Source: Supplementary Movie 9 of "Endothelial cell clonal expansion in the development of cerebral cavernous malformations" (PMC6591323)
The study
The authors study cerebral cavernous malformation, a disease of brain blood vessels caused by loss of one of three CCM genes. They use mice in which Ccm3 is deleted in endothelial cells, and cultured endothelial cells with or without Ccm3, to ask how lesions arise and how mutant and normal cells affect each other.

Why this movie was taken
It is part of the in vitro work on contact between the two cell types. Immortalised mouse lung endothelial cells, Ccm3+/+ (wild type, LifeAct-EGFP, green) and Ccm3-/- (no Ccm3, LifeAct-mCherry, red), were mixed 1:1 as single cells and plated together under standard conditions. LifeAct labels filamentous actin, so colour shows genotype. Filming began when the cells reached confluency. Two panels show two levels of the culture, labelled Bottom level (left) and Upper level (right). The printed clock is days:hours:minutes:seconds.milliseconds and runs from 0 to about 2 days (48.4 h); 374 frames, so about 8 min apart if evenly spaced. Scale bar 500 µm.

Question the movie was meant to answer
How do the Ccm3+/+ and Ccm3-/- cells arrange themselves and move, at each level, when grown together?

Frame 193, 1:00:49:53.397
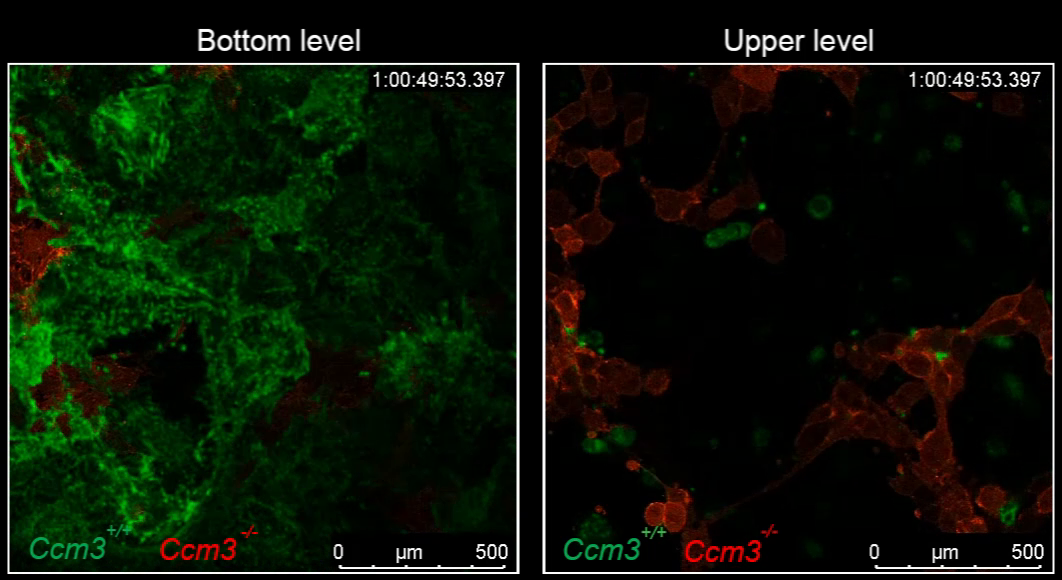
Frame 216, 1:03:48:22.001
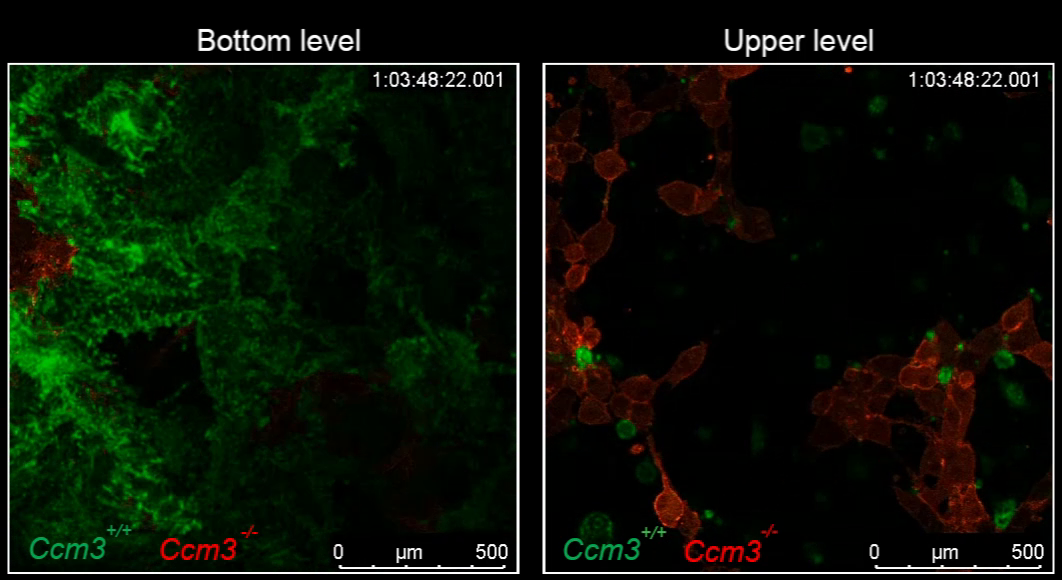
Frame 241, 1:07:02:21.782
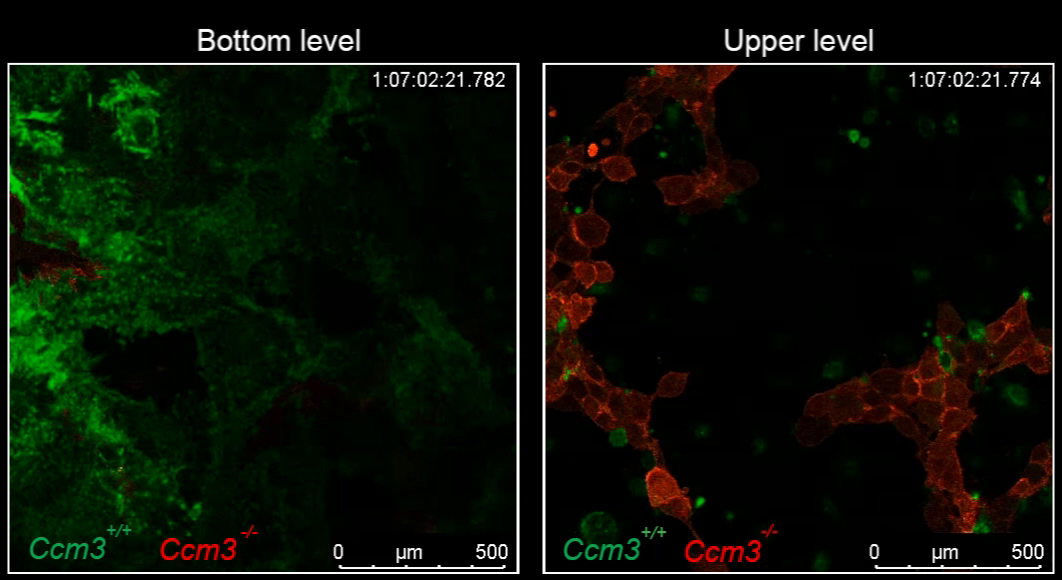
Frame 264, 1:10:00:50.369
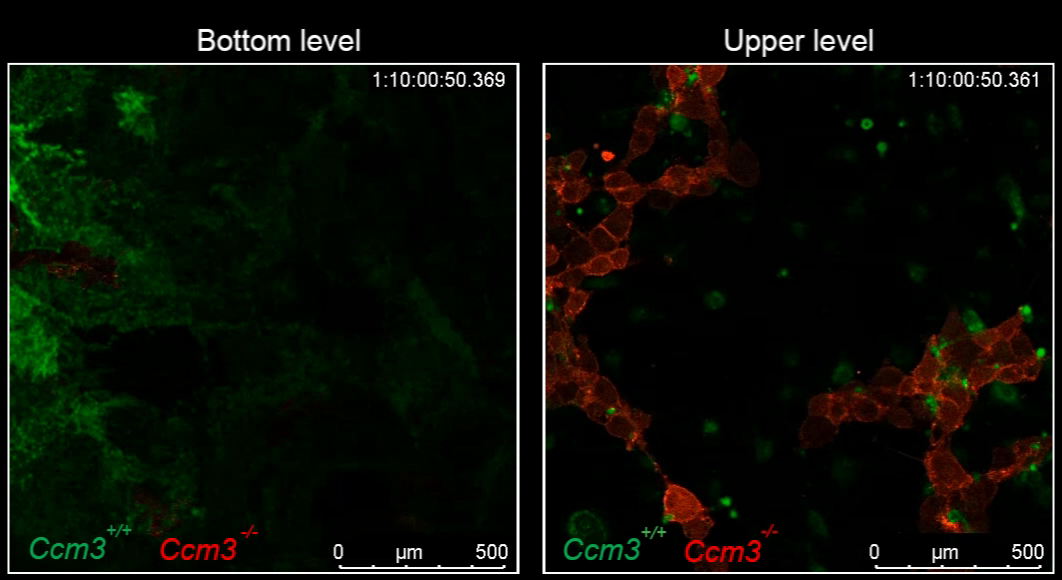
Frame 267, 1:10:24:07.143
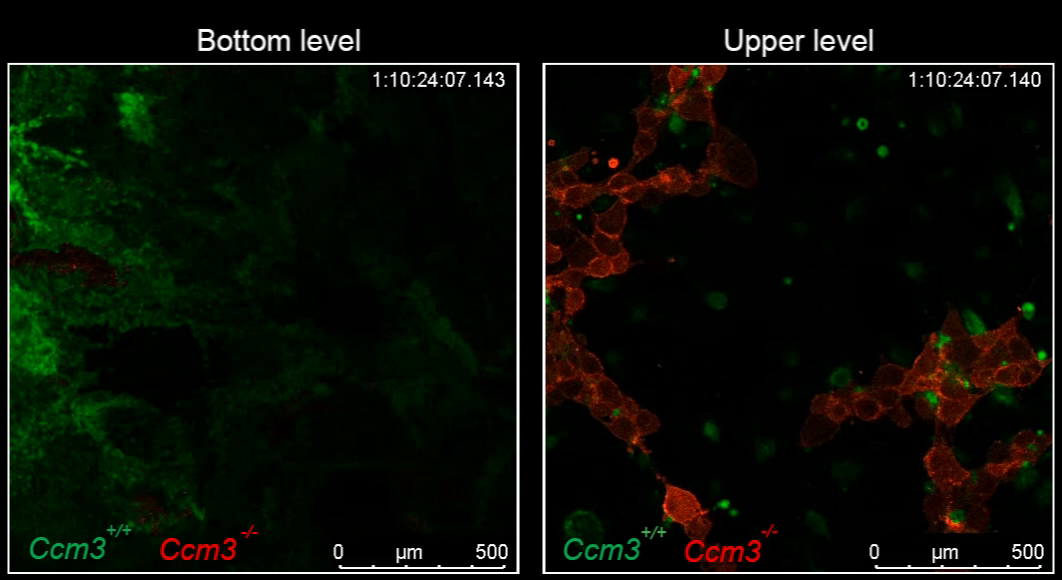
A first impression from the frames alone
Mutant sheets become cords over a wild-type layer while leaving thin basal threads, resembling active dewetting. Mutants that were broad sheets at 5-15 h become narrow multicellular cords with necks, droplet-like end cells and threads that thin and part, while their basal footprint shrinks to a wedge and then specks. This sequence resembles a cohesive, contractile tissue losing adhesion to its support. Force and adhesion were not measured. If correct, the wild-type layer might act as a less adhesive substrate on which mutants make vessel-like cords.

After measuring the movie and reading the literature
Mutant vessel cells gather into strands above normal cells
In one filmed field, blood-vessel cells lacking Ccm3 lost their patches on the dish, normal cells came to cover most of that ground, and mutants above joined into strands, some of which broke and rejoined; this looks like an early stage of the clumping the paper reports, and whether it is a sheet pulling itself off was not tested.

What drives the change cannot be tested here: there are no force, inhibitor or 3D tracking data, and the only film is one field. What can be counted is this. All 13 mutant patches on the bottom at frame 100 had lost most of their area by frame 217. Bottom mutant cover fell from 17% to 3% by frame 193, mostly before the first reader's window, while raised cords grew to 18% of the upper field by frame 241. Focus drifts and jumps, but at frame 337 wild-type signal on the right exceeds its frame-160 level while mutant signal is about a sixth.

The broad sheets were at the bottom and the cords are at the top. Upper objects merge, 56 becoming 8, and average cord width does not fall between frames 193 and 325. Thus no upper sheet narrows into cords. Early upper mutant pixels lie over bottom mutants well beyond chance, 60% against 19%, but later cord covers only 6 of 13 patches beyond the field level. Some attached mutants may pile up in place; it is not general, and each cord cell's origin is unknown.

What fills the vacated ground mostly argues against bare dewetting: 11 of 13 patches end mostly wild type at frame 337, though only 7 of 13 at frame 217, and one leaves a lasting dark hole, as retraction predicts. Wild-type signal rises as mutant signal falls, without a clear lead, so pushing and filling in cannot be separated.

Two of three measured necks thin to near loss and recover; one of these has apparently parted again by the end, and the third never parts. That is not simple one-way breakup. The basal specks are real, but brighten during a focus change.

The source paper reports the outcome, mutant spheroids over a wild-type layer, with a label swap and a wild-type mix. Supplementary Fig. 7 shows clumps joined by strands. Supplementary Fig. 5 shows mutants alone as an open mesh, although the text calls it a typical monolayer, so strand-making may be partly intrinsic.

The nearest result I opened is sorting and collective extrusion in a 50:50 epithelial mix, with forces measured and linked to active dewetting; smooth-muscle dewetting is another. What remains here is an endothelial example with a transient cord stage and rejoining necks. Sorting with displacement fits best, at about 55%; dewetting stays possible and untested.

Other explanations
1. Active dewetting proper, about 25%. For: 13 of 13 footprints lost, 1 patch leaves a lasting hole, 2 of 3 necks thin, and one apparently parts by f373; a published sorting case is linked to active dewetting. Against: 11 of 13 vacated patches end mostly green, necks rejoin, no average narrowing of upper cords, no forces. It could also drive the sorting, so the two overlap.

2. Cords mainly from cells that never attached, with attached mutants dying, moving off or being covered, about 15%. For: many separate round objects above before f130; 7 of 13 f100 patches not covered by later cord; about half the f193 cord lies outside earlier bottom mutant area. Against: overlap beyond chance. Untested without tracking.

3. Focus drift or bleaching alone, about 5%. For: tilt, fade, refocus steps. Against: red missing at f337 with green restored. It does contribute to fading patches and speck flicker.

4. Mutant-intrinsic mesh habit, compatible with the above. Supplementary Fig. 5c,d shows Ccm3-/- alone as an open mesh with strands, though the text says a typical monolayer. This weakens any need for a wild-type layer.

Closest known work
Nearest: PMC11558136 (opened). A 50:50 mix of aPKCi-overexpressing and wild-type MDCK cells sorts, tension builds in clusters, and they detach as spheroid-like structures, said to agree with active dewetting. Differs: epithelial, different gene, forces measured. Left as new here: only the endothelial Ccm3 case with a transient cord stage and rejoining necks, without force data.

PMC6591323 (opened; the source): same cells, spheroid outcome at 7 days; the cord stage and its timing are not described in the passages read.

PMC10008632 (opened): smooth-muscle sheets form 3D clusters by hole opening and active dewetting, slowed or blocked by blebbistatin. Differs: one cell type, mechanism tested.

PMC9166869 (opened): CCM3 knockout cells overproliferate in co-culture; mosaic, not clustered, in organoids. No cords in the passages read.

PMC11006332 (opened; review): CCM-knockout cells form irregular spheroids; CCM3-/- tubes on Matrigel fall apart by 17 h. Same: unstable strands. Differs: monoculture on Matrigel.

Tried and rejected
- Focus drift as sole cause: rejected at f337.
- Spliced or frozen frames: no identical consecutive frames; refocus-like steps found.
- General lifting in place: not supported per patch, 6 of 13 and 5 of 9 covered by cord, despite pixel-level enrichment.
- Bare retraction as the general mode: not favoured, 11 of 13 mostly green at f337, but 1 lasting hole fits it.
- Upper narrowing from sheet to cord: not found; the same measure registers thickening from 37-41 to 59-61 µm, f145 to f193.
- One-way breakup of necks: rejected for 2 of 3, which recovered; the third never parted.
- Order of wild-type arrival and mutant loss: unresolved.
- Movies 10 and 11 as controls: wrong geometry and duration.

